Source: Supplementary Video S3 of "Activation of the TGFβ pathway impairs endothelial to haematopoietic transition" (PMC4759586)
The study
The authors differentiate mouse embryonic stem cells in culture to follow the endothelial to haematopoietic transition (EHT), in which endothelial cells give rise to blood progenitors, and activate or inhibit TGFβ signalling to test what it does in this process.

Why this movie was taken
It is the TGFβ2-treated condition (5 ng/ml recombinant mouse TGFβ2) in a set that also includes plain medium, DMSO vehicle and the TGFBR1 inhibitor SB431542. Sorted VE-Cadherin+ CD41+ cells (pre-haematopoietic progenitors) were plated on gelatin in haemogenic endothelium medium. In this assay, flat adherent cells are read as endothelial-like and round floating cells as blood-like; round cells were counted by software. Single panel, phase contrast, no fluorescent marker. One image every 15 min; the legend says 64 h, but the file's 241 frames would span about 60 h at that interval. No clock is printed, and the time of the first frame after plating is not stated. Playback 10 frames per second. Scale bar 200 µm.

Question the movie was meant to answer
With TGFβ2 in the medium, how do the shape, attachment and number of these cells change over time, if at all?

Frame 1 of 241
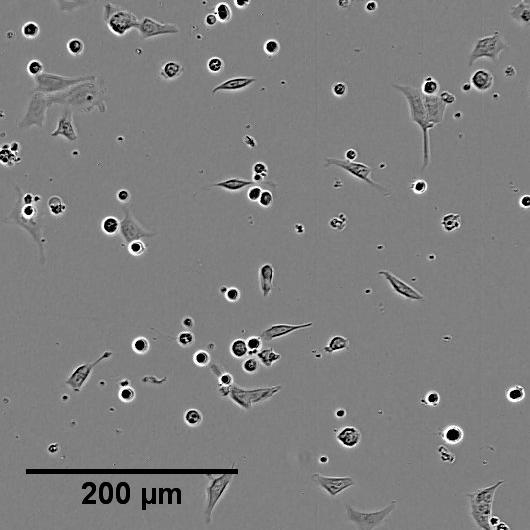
These cells are caught partway between two identities. VE-Cadherin+ CD41+ pre-haematopoietic progenitors still carry an endothelial adhesion protein while already displaying an early blood marker. In EHT, known from other work, such cells switch on blood regulators such as Runx1, shut down the endothelial programme, loosen their contacts with substrate and neighbours, round up and release as blood progenitors. TGFβ2 binds a receptor complex containing TGFBR1, whose SMAD2/3 signalling can alter adhesion, cytoskeleton, proliferation and survival. The experiment asks whether that input changes the balance between staying flat and rounding up.

At the start the population is sparse and mixed. Some cells have gripped the gelatin and spread into thin polygons or spindles roughly 40–65 µm long, several with drawn-out tails that suggest migration; a few touch in small groups, but no endothelial sheet exists. Many others are compact, phase-bright-rimmed spheres about 10–15 µm across, some resting against flat cells. Roundness alone does not make these blood cells: with the time since plating unknown, some may simply not have attached yet. Knobbly, fragmented cells and small particles suggest that some cells have died, probably from sorting and replating. A few partly spread cells could be attaching or detaching; only later frames can tell.

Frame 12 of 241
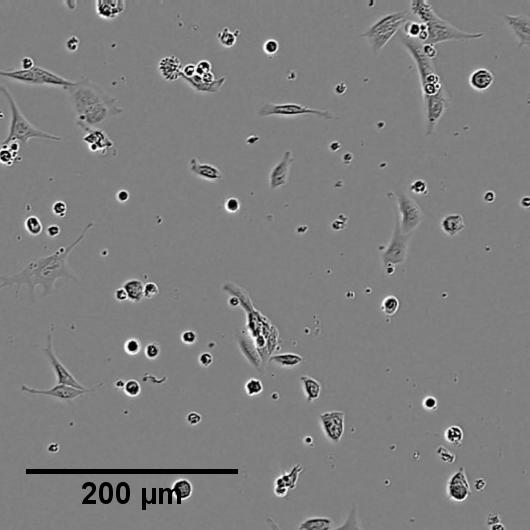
Over roughly 2.75 h, the adherent cells crawl and reshape continuously, so their flat, elongated form is a dynamic migratory state, probably driven by actin protrusion and turnover of adhesions to the gelatin. Spindles and polygons have shifted by tens of micrometres, and one spread cell now reaches about 100 µm with its processes. Several flat cells gathered into a small, changing group near the middle, but no stable sheet has formed. One flat cell appears to compact, extend again and then compact once more, so brief rounding need not mean commitment to blood fate.

At lower left, a lone long-tailed spindle rounds into a smooth sphere within 15 minutes, and the next image shows two flat cells joined at a point, which crawl and stay in touch. This is a rapid division with full respreading, so some smooth round cells here are mitotic. Several other smooth spheres have barely moved and still have not spread, which makes simple delayed attachment less likely for them without proving blood identity. Others turned knobbly and granular, consistent with blebbing and death. No clear population-wide shift toward flat or round is visible yet, and a TGFβ2 effect cannot be isolated here.

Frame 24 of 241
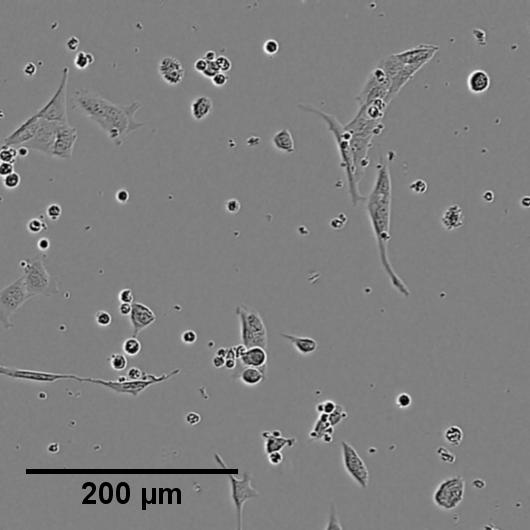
The adherent cells are now finding one another and holding on, while cell death continues among them. In the upper part of the field, scattered flat cells have lined up into an overlapping chain. Near the lower left, the two sister cells from the earlier division have stayed in contact while crawling apart, and are now drawn into an end-to-end line about 170 µm long, so some contacts here are inherited from division rather than made by meeting. Several other cells press together edge to edge. VE-cadherin, the marker they were sorted on, may help stabilise these contacts, though it is not visible here.

Below the central group, one polygonal cell stays spread and mobile for over two hours, becomes rough-edged, then breaks into rounded fragments within about 30 minutes. This looks like apoptosis, and shows that rounding of a flat cell can mean death rather than blood formation.

In the central group, two smooth round bodies have just appeared where flat cells lay. They could be a dividing pair or cells rounding up in EHT; whether they respread should help decide. Most isolated spheres stay put, and no overall shift toward round cells is evident.

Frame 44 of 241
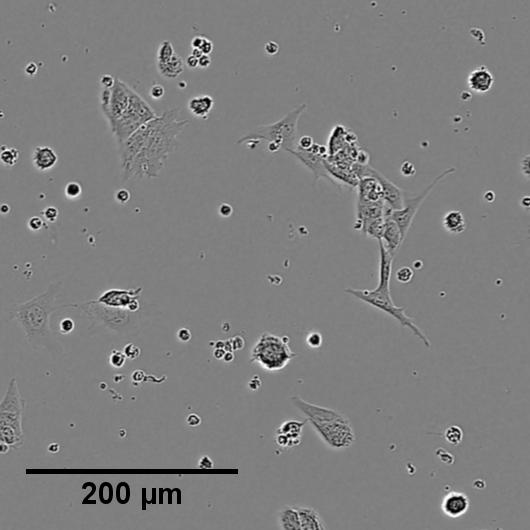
Contacts are now proving durable in some groups and temporary in others, while rounding is often reversible. The upper chain stretches, bunches and fans out over these 5 h without dispersing, and elongated cells still pull at its ends. At the upper left, flat cells have joined into a broad patch, yet the end-to-end pair at lower left comes apart, so touching alone does not commit cells to a sheet.

In the central group, the two smooth round bodies are gone within 45 minutes, replaced by spreading cells. That favours division or transient rounding over EHT. Below the group, a spindle compacts into a spiky ball, holds that form for about 30–45 minutes, and is a flat polygon again in the next image, a reversible rounding with no sign of division. A flat cell in the central group spreads broadly, then contracts over the last two hours into a spiky-edged ball; the spikes are probably retraction fibres left where adhesions still hold. It could be entering mitosis, dying or detaching.

A textured cell at lower right has compacted into a bright sphere and remained round for about 4 h, a better EHT candidate, though its fate is unproven. Flat, adherent cells clearly persist.

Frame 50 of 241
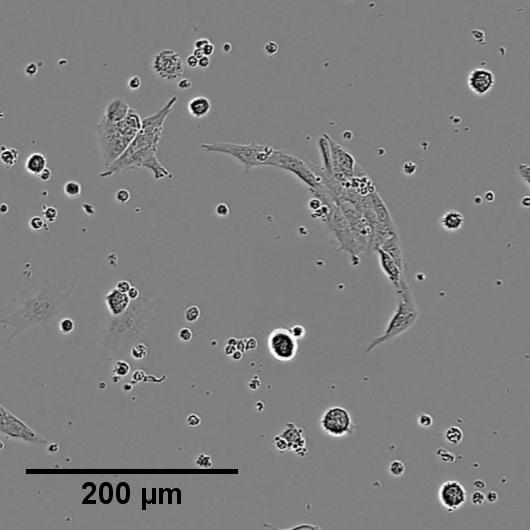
Two sides of the adherent population diverge over these 1.5 h: cells in the chain tighten their association, while two lone flat cells give up their spread shape. In the chain, the outstretched right-hand process withdraws and the piled-up cells flatten and align into an arc. Its lowest cell is drawn out on a thin tether, which holds and then broadens again, so the contact probably bears tension through cell-cell junctions and actomyosin.

The central spiky ball loses its spikes within 15 minutes and becomes a smooth, bright sphere, as its remaining anchors release. It stays round, about 25 µm across, briefly looks notched, but has not divided. Below it, a tapered flat cell shortens, changes shape for about an hour, then rounds abruptly. Mitosis, death and EHT all remain possible for both.

The lower-right EHT candidate has deformed and turned knobbly, with small bodies now beside it. This fits blebbing and weakens that reading, though the bodies could have drifted in.

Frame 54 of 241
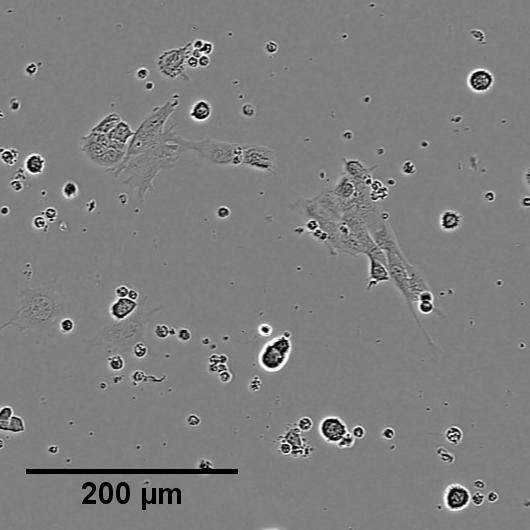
The chain's contacts give way at one point and re-form elsewhere, so its cells are exchanging partners under traction. Over 45 minutes the left-hand pair stretches toward the upper-left patch, meets a spread cell there, and pulls free of the main group, leaving a gap. The pair stays joined, so some contacts outlast others, probably because opposing actomyosin pull breaks the weakest. The lowest chain cell withdraws its long tail and compacts; two small round bodies then sit near its former position, which could be its daughters, its fragments or drifting cells.

The lower of the two rounded cells elongates, becomes unequally lobed, then appears as one sphere beside a small knobbly body, which fits blebbing and fragmentation better than equal division. The central sphere has just become two-lobed, so division or blebbing remains possible. At the left edge, a spindle shortens into two compact bodies, probably dividing.

The lower-right EHT candidate is smooth again, so its knobbliness alone was weaker evidence of death than I suggested.

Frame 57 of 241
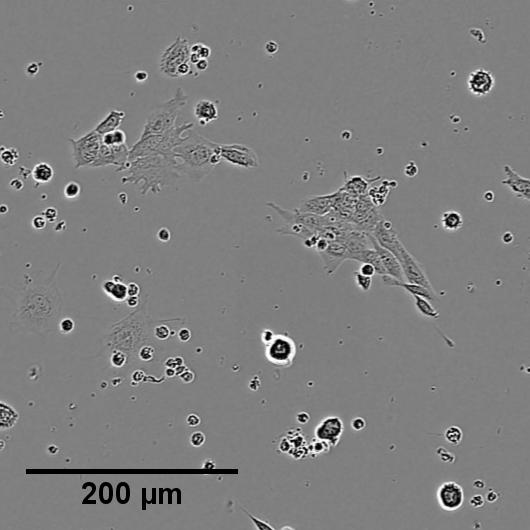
Several cells in the adherent groups are probably dividing and returning to the gelatin, so much of the rounding here is temporary mitotic rounding rather than EHT. Below the chain, a small spiky cell rounds within 15 minutes, becomes two bodies by the next image, and one is now angular again. At the chain's lower end, the two round bodies give way to elongated cells, favouring daughters over fragments. A compact cell in the upper-left patch has just become a tight pair, perhaps another division.

The central sphere has not divided: its second lobe became a blebbed cap, blebs then appeared on the opposite side, and it is now one smooth sphere. Its cortex probably ruptures from the membrane and heals under actomyosin tension, so the blebbing does not prove death. The lower rounded cell remains irregular, while a spiky cell beside it breaks into fragments, probably dying.

The detached pair reaches briefly back toward the chain, retracts, and stays with the upper-left patch.

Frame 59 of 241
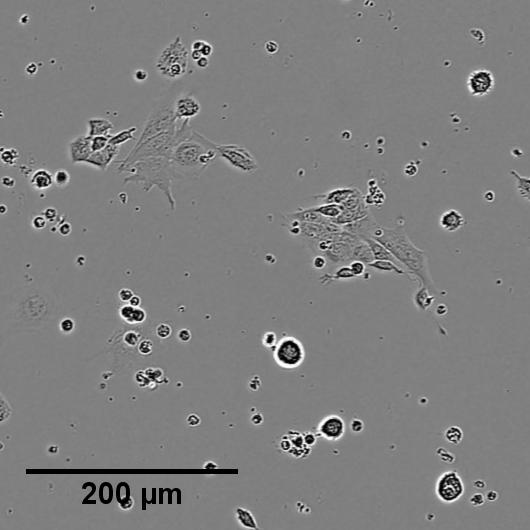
The probable divisions resolve over these 30 minutes, with daughters going back to an adherent life, while two cells hold a round shape without dividing. In the upper-left patch, the tight pair separates within 15 minutes and is now an angular cell beside a short spindle, which supports division rather than EHT. Below the chain, one of the paired bodies has stretched into a spindle with a branched leading process, but its partner is still round, so probable sisters respread at different speeds or one may not respread.

In the chain, the left process retracts and the left side bunches up, while a long right-hand cell broadens into a polygon, consistent with shifting traction and protrusion.

The lower rounded cell has become a smooth sphere again, so my fragmentation reading now looks too strong. The central sphere also stays smooth and undivided, with its small neighbour now separate. Both remain possible EHT cells, but prolonged mitosis or damage could look the same.

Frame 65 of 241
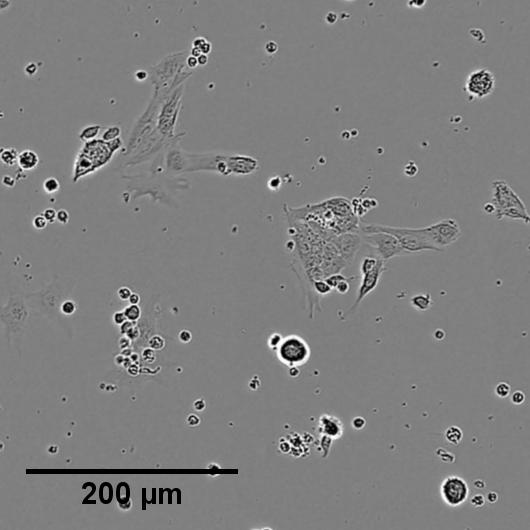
The adherent population keeps renewing itself by division, and most rounding that resolves here ends in return to the gelatin. At the left edge, a very flat cell rounds within 15 minutes, appears as two bodies in the next image, and both spread thinly soon after: the same rapid mitotic cycle seen in the first hours. In the upper-left patch, two round bodies appear at the rim of its compact left cluster and are now oval and angular, probably another division, while a rounded cell on the patch stretches into a spindle.

The chain's left side flattens into a closer sheet, but its lowest cell breaks away. A right-hand extension reaches a rough, spiky round cell that had stayed in place since the first frame, about 15.5 h. Within 15–30 minutes of contact a spread cell lies at the extension's tip where it sat, so even a long-rounded, rough-surfaced cell was probably alive and able to respread, perhaps helped by contact; the neighbour sliding beneath it is the main alternative.

The central and lower-right spheres remain round and undivided, so EHT stays possible. The lower rounded cell turns ragged again with an angular body beside it: blebbing, death or partial reattachment could explain this.

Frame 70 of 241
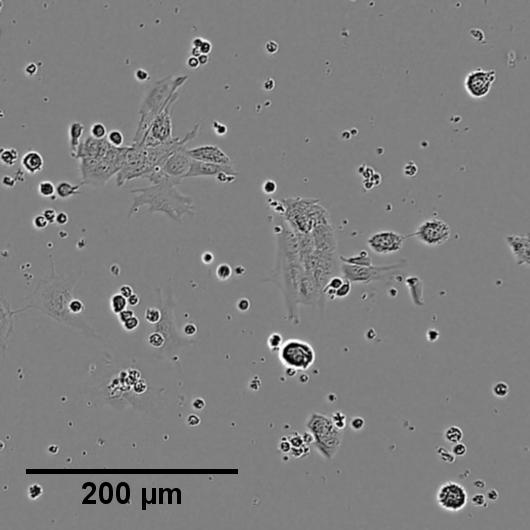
The adherent cells keep exchanging contacts, and one long-rounded cell has gone back to the gelatin. The lower rounded cell becomes smooth, turns two-lobed by the half hour, then spreads into a flat polygon beside a knobbly body. Late division with one failing daughter, or recovery after blebbing, could explain this; either way, my EHT and whole-cell death readings now look wrong for the part that respread.

The chain's main body flattens into a tighter sheet while its right-hand extension thins, breaks away and contracts into two ovals joined by a fine thread, probably because actomyosin pull overcame the weaker junction. A long-tailed cell beside it shortens its tail.

In the upper-left patch, the compact cluster spreads and merges with its neighbours, but the two cells on its rim are round again, weakening my view that they were respreading daughters.

A compact body on the central sheet vanishes as round cells appear outside it; release is possible, but drift fits too. The central and lower-right spheres remain undivided.

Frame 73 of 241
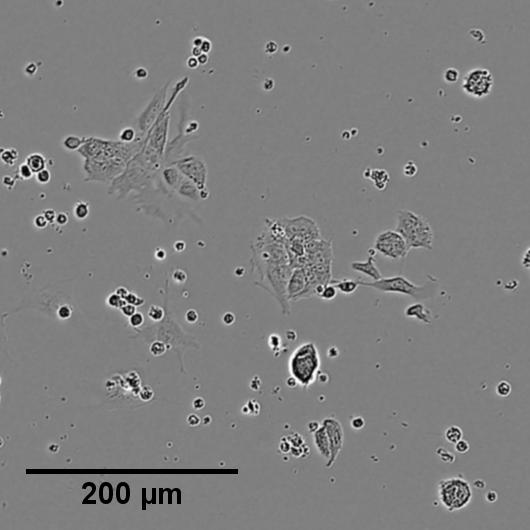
The large central sphere is probably regaining its grip on the gelatin. It is smoothly round at first, then within 15 minutes becomes lemon-shaped with pointed ends, and it holds that form while still thick and bright. Tension against new adhesions would draw out such points, although it has not yet spread. After more than 5 h round and undivided, this weakens the EHT reading. The lower-right sphere looks broader with a rough rim, which could be early attachment or blebbing.

The central sheet shortens and widens as its cells become distinct, bordered polygons, a more epithelial-like packing. The two ovals that broke away are touching again; the right one spreads within 15 minutes, the left more slowly, so the retraction was reversible.

The respread lower cell narrows and now appears as two elongated cells side by side. This supports late division, and suggests I was wrong to assume one daughter had failed, though a binucleate or overlapping pair was possible.

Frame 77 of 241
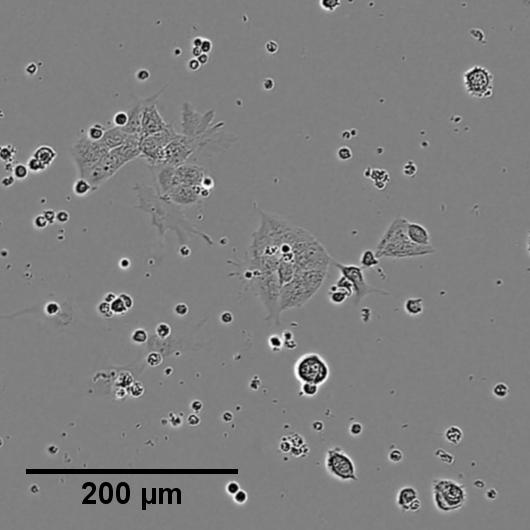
The adherent cells keep their hold on one another by contracting and respreading, while the large central sphere fails to reattach. It loses its pointed ends within half an hour and is smooth and bright again, with a small dark body at its rim. My regained-grip reading now looks wrong: brief tension or blebbing could have made the points, so EHT, stalled mitosis and damage all remain open.

In the upper-left patch, spread cells first shorten and open gaps, two compact bodies appear at the junction, and by the hour flat polygons bridge it. Actomyosin contraction followed by renewed protrusion would explain this, though division could contribute. The central sheet flattens further and gains a smooth, arched right edge, probably tensioned by actin; a dark body on it breaks into smaller ones, probably a dying cell.

The lower pair compacts into one spiky cell, weakening my two-daughters reading. The lower-right sphere becomes angular, favouring partial attachment over blood release.

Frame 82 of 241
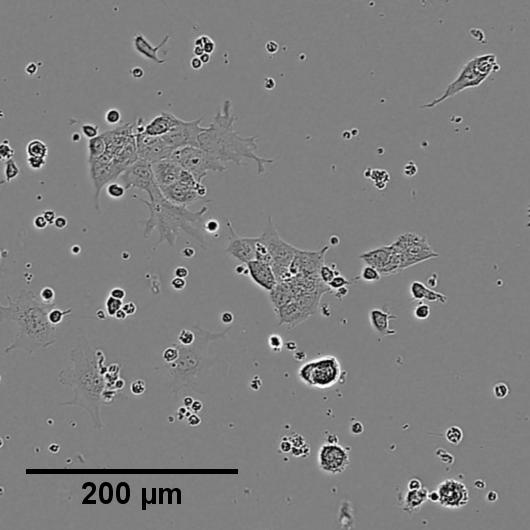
Most cells that round here keep their attachment or soon regain it, so the population stays strongly adherent. The strongest case is at upper right: a cell that had stayed round and in one place since the first frame, about 19 h, first smooth and later spiky, stretches into a long-tailed migrating spindle within 30 minutes, with no visible division and no neighbour touching it. Long roundness alone is therefore no evidence of blood fate, and contact with a sheet is not required for a rounded cell to recover. Beside the central sheet, a spindle throws out a long process, becomes a smooth sphere within 15 minutes, and is replaced by two touching bodies in the next image; at least one angular cell then lies nearby, so this was probably a mitotic cycle. The lower cell rounds, spreads and becomes spiky again, probably through alternating contraction and protrusion.

In the upper-left patch, the thin cell below it meets the others and broad, jagged lamellae extend outward. Very flat cells at lower left also spread more widely.

The central sphere elongates as its side body blends into its outline, which fits a retracting bleb, engulfment or overlap. The lower-right cell compacts to a spiky ball, so its attachment remains unstable.

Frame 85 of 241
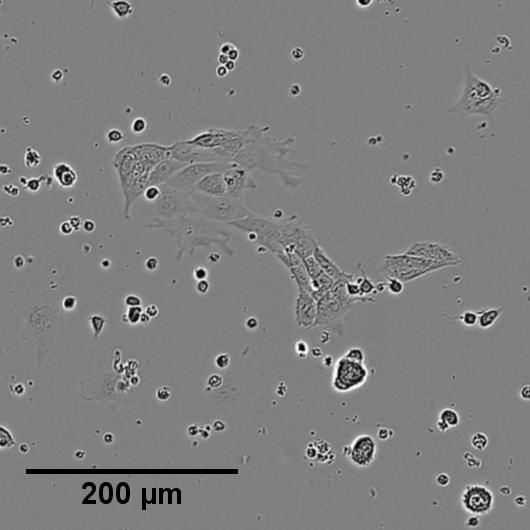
The two main adherent groups join into one continuous strand over these 45 minutes. The central sheet lengthens and narrows as its upper cell sends a pointed process toward the upper-left patch. The gap is still open at 15 minutes, the tip reaches the patch's lower edge by 30, and a broad band of cells spans the junction by 45. Protrusion probably made the first contact, with adhesion and traction then widening it. VE-cadherin may help, but whether a true junction has formed is unknown.

At upper right, the migrating spindle retracts its tail and spreads into a polygon, so it switches from directed crawling to broad adhesion without rounding.

The central sphere gains a lobe on one side, then a small body on the other that now sits against it like a cap. Repeated blebbing or a passing cell would explain this, and it has neither spread nor clearly divided. The spiky lower cell becomes a smoother oval, probably losing some retraction fibres, which does not yet show release.

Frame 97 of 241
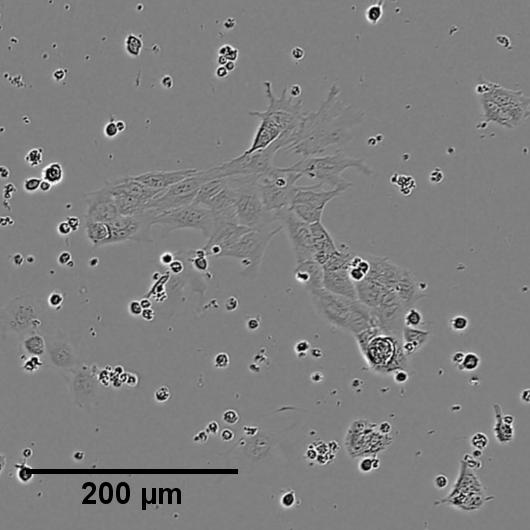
The adherent network is drawing in its neighbours, and three cells that had long stayed round or unstable now regain a grip on the gelatin. The central sheet extends fine processes to the large central sphere within about half an hour and its cells press against it. The sphere stays round for another 1.5 h, turns angular with spikes, and now has a flat skirt around a thick, vesicle-filled body. Contact may have promoted spreading, though neighbours sliding beneath it could look similar. Either way, the EHT reading weakens further.

The lower cell flattens, compacts once and respreads, while the lower-right cell stays a spiky ball for at least 1.5 h before spreading into a triangle: it was probably retained, not released as blood.

The two-cell patch on the right lengthens toward the sheet and merges with it. At upper right, the polygon rounds within 30 minutes, then alternates between lobed, spiky and round before spreading again by 2 h as one cell with a small knobbly body on its edge. Repeated cortical blebbing fits this better than division, since no second daughter spreads. Most of the small round bodies that stay put are by now shrunken or granular remains of spheres present at the start, probably dead cells rather than a store of living blood cells.

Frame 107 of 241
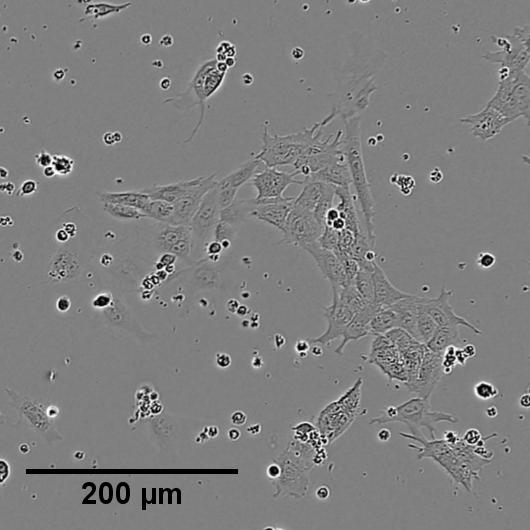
The large central sphere completes its return to adherent life, so this cell was not being released as blood. Its vesicle-filled body is first drawn into a wedge at the sheet's tip, then thins over about 2 h until flat, granular cells occupy that margin. Integrin adhesion and contact with neighbours probably helped; whether it divided or merely lies among others is unclear.

The sheet also exchanges members. A dark spindle on its upper edge pulls away, is round by about 1.25 h, and apparently respreads beyond the sheet as a long-tailed cell or overlapping pair. Leaving the sheet can therefore precede migration rather than EHT. The thin upper fan breaks up while a spindle about 110 µm long lines up along the right flank, and the left arm narrows, probably under traction.

The lower cell stays attached as it narrows. Small spheres persist, without an evident population-wide shift toward rounding.

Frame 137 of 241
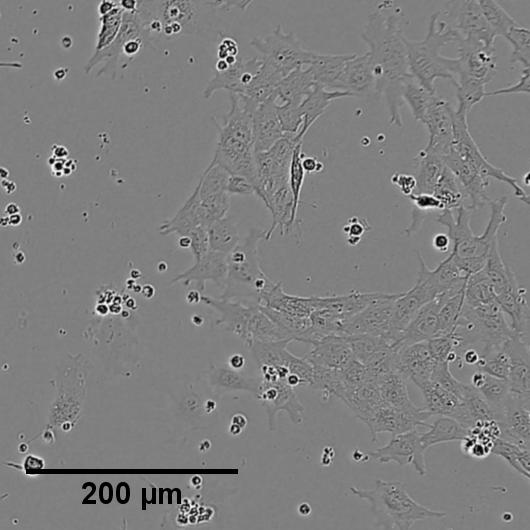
Over these 7.5 h the adherent cells become more numerous and consolidate into a broader network, so with TGFβ2 present this population still favours spreading over release. The area enclosed by their outlines grows from roughly a third to over half of the field, the fastest expansion so far. In the lower right, the strand widens into a multi-row sheet as cells from the right border join it. Division and immigration probably both contribute, but their shares are unclear.

Connections remain under tension. Around the middle of the interval, upper and lower groups are bridged by a spindle drawn out to about 130–140 µm. It then shortens toward the upper group, leaving a gap, and later elongates again; cells soon reconnect the groups along the left flank. The network now curves around an open space, and the lower sheet's smooth, concave margin suggests a contractile actin cable.

Near this sheet, a large round cell stays compact for about 5 h, alternating between smooth, pointed and triangular, and is now a dark, drawn-out body at the edge of cells spreading in from the right. It has neither divided nor spread; unstable adhesion, damage or EHT remain possible. Two bodies near the spindle give way to a knobbly cluster, suggesting death. Round cells show no obvious increase.

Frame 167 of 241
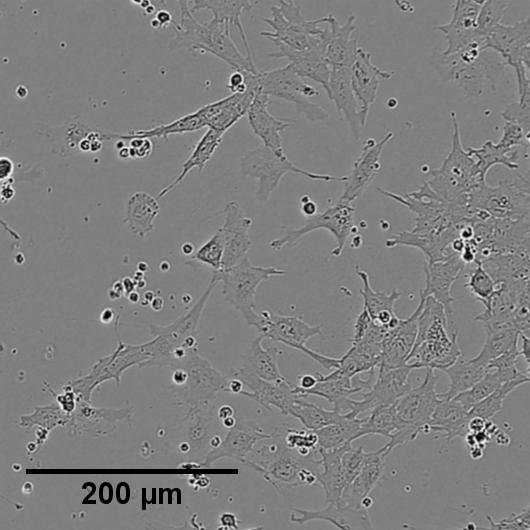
The network remodels into a looser lattice, as its cells give up contacts with each other more readily than their grip on the gelatin. The left flank thins and parts within about 4 h. Later a spindle leaves the upper group, crosses the gap, becomes a smooth sphere held by a thin stalk to a lower cell, and is spread among the lower cells 15 minutes later. It changes groups by brief rounding and respreading, without visible division or release, and the upper and lower cells are again separate by the end. The lower sheet's smooth concave margin breaks into protruding cells within about 2.5 h, so any actin cable there was temporary, and my picture of steady consolidation was too simple.

At the upper group's left edge, broad cells bunch together, then draw out into long tapered arms, probably as protrusion and traction outcompete cell-cell adhesion. A branched cell at the tip of one arm lets go and becomes an isolated, flat disc, so losing neighbours did not mean release. Spread cells also occupy more of the lower left, by migration, division or both.

TGFβ2 can induce a mesenchymal-like shape in other mouse endothelial cell lines [PMC7907445], but this movie alone cannot show that it does so here. Small round cells and knobbly, probably dying clusters persist without an obvious rise in round cells.

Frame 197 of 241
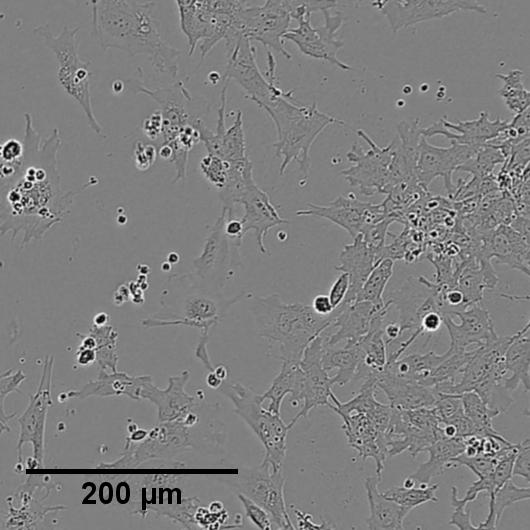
The adherent cells redistribute rather than release: they crowd into a nearly continuous sheet on the right, while the left side stays sparse. The lattice I described was therefore a passing phase, as division and migration refill gaps between groups. A clear division is seen between the upper and lower groups: within about 45 minutes a spread cell draws up into an oval and then splits into two round bodies, which separate and are spindles again about 1.5 h later. Granular bodies gather in the crowded part, perhaps dying cells trapped among living neighbours.

The long tapered arms of the upper group detach within about 1.25 h, and two of their cells fail to stay spread. One compacts directly into a rough, knobbly body; the other, a spindle, respreads briefly and compacts by about 2.75 h. One such body stays knobbly to the end and is now among flat cells, more consistent with blebbing and death than EHT.

The isolated disc becomes the flat cell that elongates nearby. Beside it, a very broad, thin cell spreads without neighbours, then shifts toward the left edge and ends covered in round bodies, through overlap or possibly uptake of dying cells.

Smooth ovals and spheres repeatedly appear along the sheet margin, including the current touching pair. These two were separate, angular cells half an hour earlier, so they have met rather than just divided. Round cells do not visibly take over.

